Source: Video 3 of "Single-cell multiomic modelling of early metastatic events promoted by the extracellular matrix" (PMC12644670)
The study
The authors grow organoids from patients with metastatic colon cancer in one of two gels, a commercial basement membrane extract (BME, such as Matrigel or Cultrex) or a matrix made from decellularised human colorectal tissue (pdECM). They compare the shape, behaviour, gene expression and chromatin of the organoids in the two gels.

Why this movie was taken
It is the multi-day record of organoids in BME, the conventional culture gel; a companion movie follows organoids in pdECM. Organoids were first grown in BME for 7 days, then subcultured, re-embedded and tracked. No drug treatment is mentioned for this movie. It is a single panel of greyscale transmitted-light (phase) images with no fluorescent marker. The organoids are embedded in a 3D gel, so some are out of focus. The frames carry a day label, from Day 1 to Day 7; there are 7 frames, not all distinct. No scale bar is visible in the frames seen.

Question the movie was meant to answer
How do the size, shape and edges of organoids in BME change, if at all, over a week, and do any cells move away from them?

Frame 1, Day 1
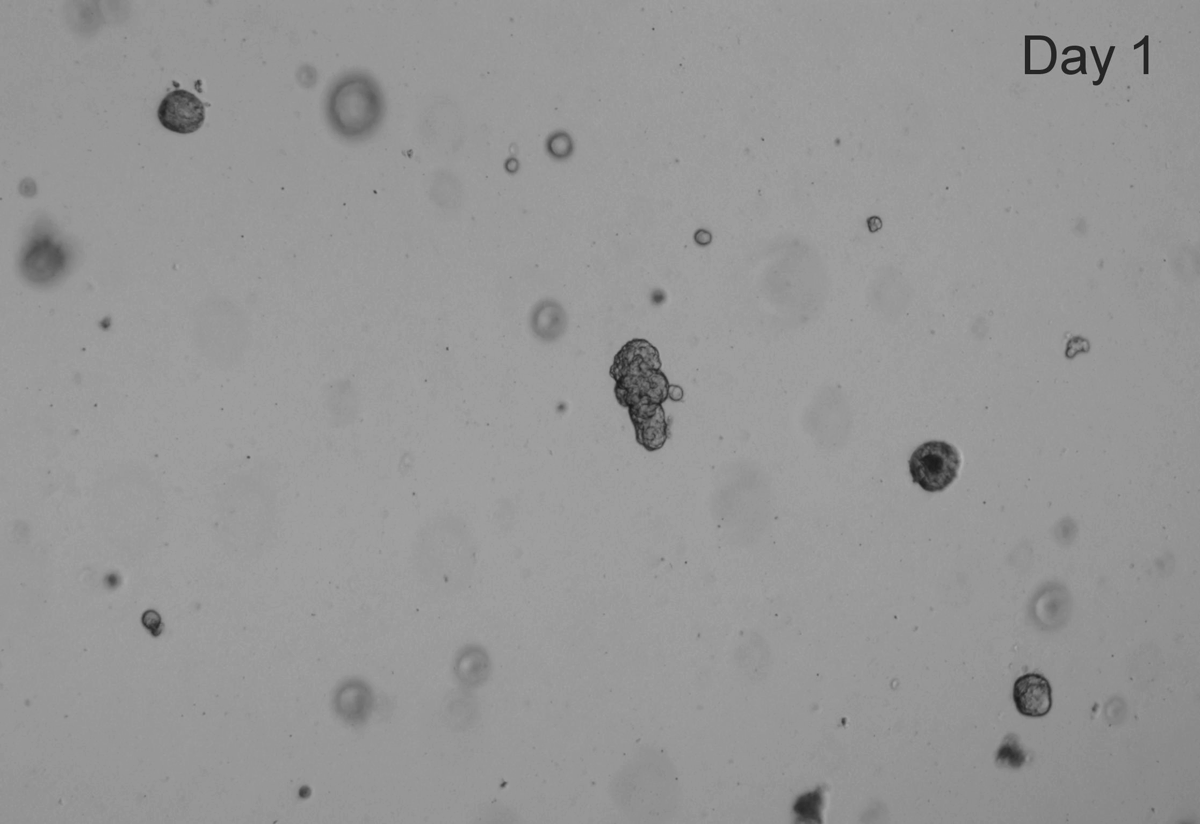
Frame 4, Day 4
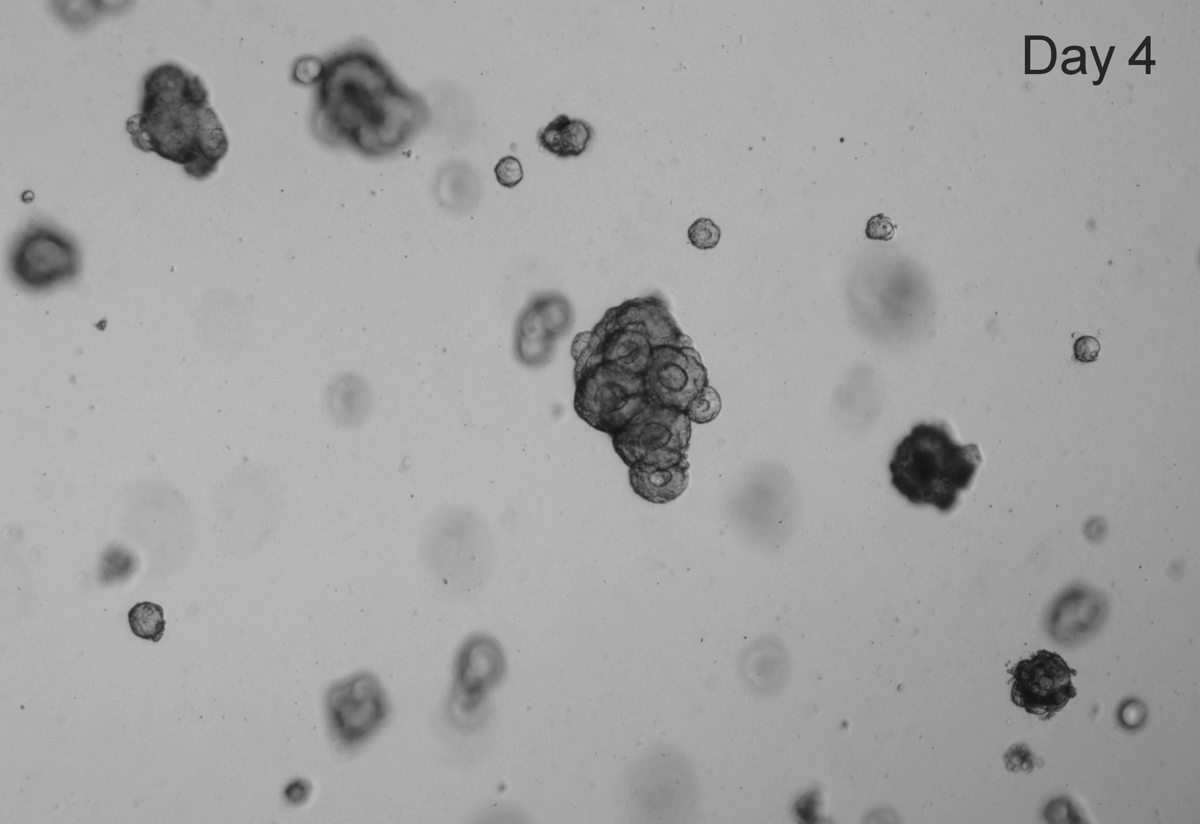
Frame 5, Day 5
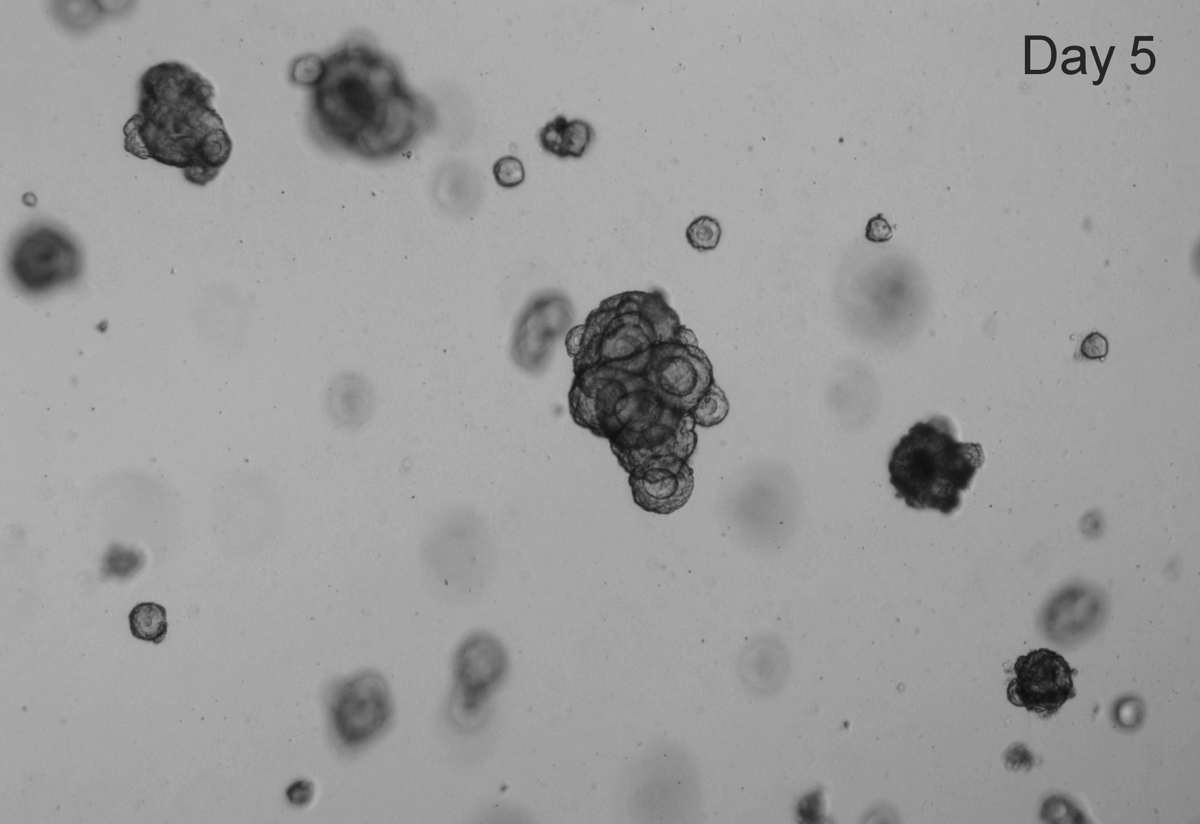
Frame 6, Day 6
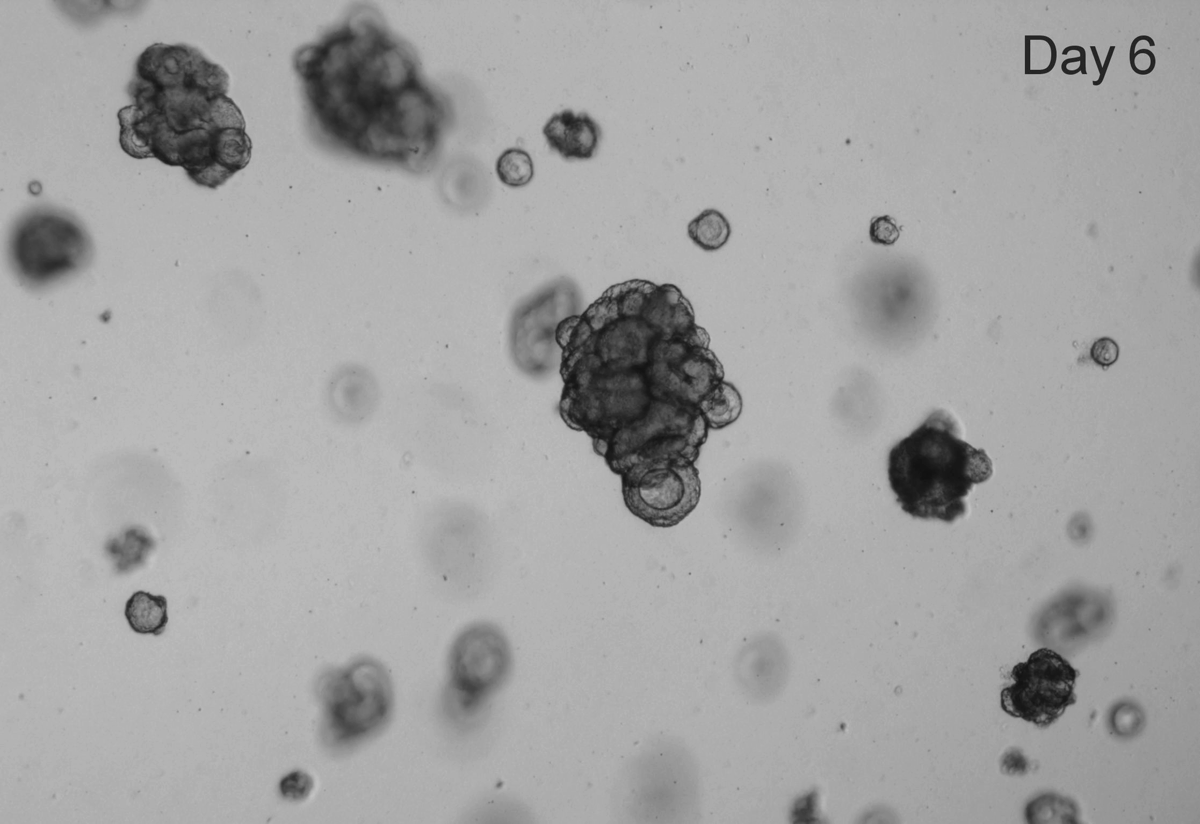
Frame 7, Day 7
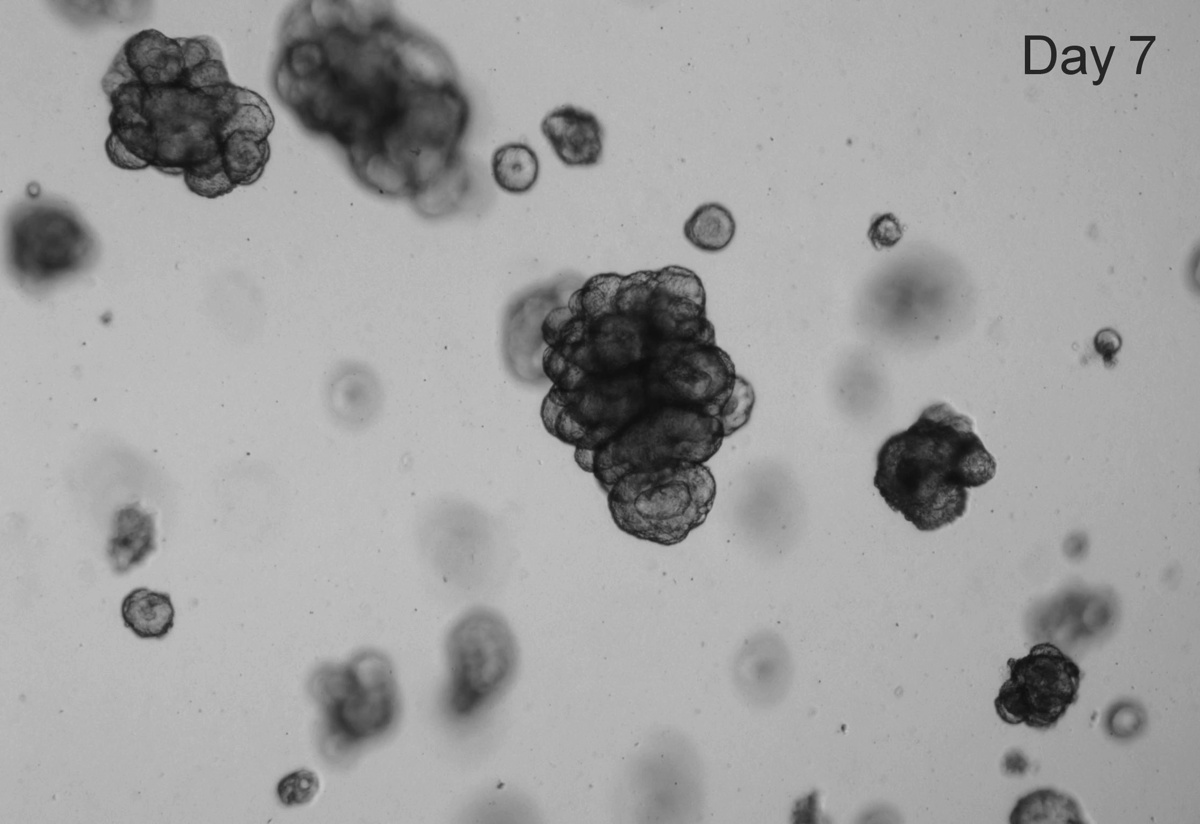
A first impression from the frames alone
A small cell clump moves steadily through the gel, away from a stationary neighbouring cyst. Seen: a small dark body on Day 1 becomes a larger, irregular clump by Day 4. Its centre shifts in a consistent direction at Days 4, 5, 6 and 7, by more than one Day 1 body width overall, while the cyst beside it stays almost in place. The gap between them widens and the clump's outline stays irregular rather than round. Inference: this may be collective motility, asymmetric growth, or a push from the large blurred body behind it. Earlier notes reported only one displaced cyst, so this is a second and larger case that bears on the migration question. Defocus, and the assumption that it is the same body throughout, limit confidence.

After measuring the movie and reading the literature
Small tumour organoid grows lopsidedly and shifts position
Over a week in the standard gel, one blurred tumour-cell cluster grew about tenfold in area, mostly towards one side, and by the last days had largely left its starting spot, while gel specks around it and the neighbouring organoid stayed put.

Organoids in basement membrane gel are expected to enlarge in place. The first reader picked out one blurred clump that seemed to travel steadily away from a still neighbour. This is 1 of 14 cleanly tracked bodies in the movie, so whatever it shows is a single case.

The test that mattered most came out largely against migration. If the clump travelled, its rear should advance with its front. From Day 2 to Day 7 the front gains about 50 px and the rear only 6-7 px at four of five contour thresholds, 14 px at the strictest. Area rises about tenfold. Most of the shift is therefore one-sided enlargement. Motion is also uneven, and the 'widening gap' is only centre to centre: the clear space between clump and cyst narrows from 36 to 17 px.

Something does move, however. After removing a field rotation of about 0.8 degrees, the clump's centre shifts by 44 px, about 2.3 Day 1 diameters, against a field median of 5.6 px and 5.5 px for the neighbour. Between Days 1 and 2 both edges advance, rear 10-12 px and front 15-17 px, and by Days 6-7 the original footprint is mostly empty. The unused Day 2 and Day 3 frames make it very probable that this is one body throughout. Of 17 small gel marks within 116 px, all 17 stayed within 4.5 px of their start. So in-plane gel flow does not explain the shift, unless the clump lies at a depth that these marks do not sample. The large blurred body lies ahead of the clump in projection, not behind.

In the companion BME movie 3 of 55 bodies shift by more than a diameter in 24 h, with rear and front together; whether the gel is dragged there is unresolved. One of 43 does so in the short pdECM movie, and the 7-day pdECM count is unreliable.

The paper plots covered area, disseminated cells and aspect ratio, and says invasion was not observed in BME. I found no mention of organoid position in the passages, figures and supplement read. Whole-organoid migration in Matrigel is already described for chick intestinal organoids.

My reading: one-sided growth plus a modest early shift, seen in one clump. Cause, depth motion and active migration are untested; hourly z-stacks with beads would decide.

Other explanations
1) Active migration of the whole clump, about 0.17. For: rear moves 17 px, site vacated, local gel still; in Video 1 small bodies move 20-31 px in 24 h with rear and front together. Against: after Day 2 the rear moves 6-7 px while the front moves about 50 px.
2) Gel strain or push by a neighbour, about 0.05. Against: 17 of 17 nearby specks moved at most 4.5 px; the neighbour cyst is nearly still; the large blurred body lies ahead in projection, not behind. For: specks may lie at a different depth from the clump; the blurred body changes shape day to day (rough).
3) Stage drift, rotation or parallax, about 0.03. Rotation is real but removed; other bodies and faint defocused marks beside the clump do not follow it.
4) Two bodies confused, or the deep blurred body counted as clump, about 0.05. Against: outlines overlap on every consecutive day. For: Day 7 top edge is uncertain.

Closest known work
Nearest: PMC6514079 (opened by keyword passages): chicken embryo intestinal organoids in Matrigel; about one in ten actively moves at 10-20 um/h (24 h distances 144-458 um), with rotation and fusion; ROCK inhibition did not abolish migration. Same: whole epithelial organoids changing position in basement membrane gel. Differs: normal chick tissue, continuous imaging, clear migration. What is left as new here is only one human colon cancer example, about 2.3 starting diameters in 6 days, mostly by one-sided growth.
PMC5828197 (opened by keyword): growth and morphology of human colorectal tumour organoids; only an introductory passage was returned, nothing on displacement.
PMC9645660 OrganoID and PMC13534601 SWIFT (seen only as openings in a check, not opened): brightfield single-organoid tracking tools.

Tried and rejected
Phase correlation for drift returned about 0 shift, probably locked to a fixed background; speck tracking was used instead. A low threshold merged the clump with the blurred body at Day 7 and merged many neighbours; replaced by the contrast-relative contour and merge-filtered tracks. The first four-movie run gave no output. Tracking the large blurred body was contaminated by the clump. Local speck motion around the three Video 1 movers was inconclusive: medians are small but some specks near them shift by 10-25 px and others may be mismatched, so local drag is not excluded there. BME against pdECM rates were not compared. No scale bar, so distances are in px.

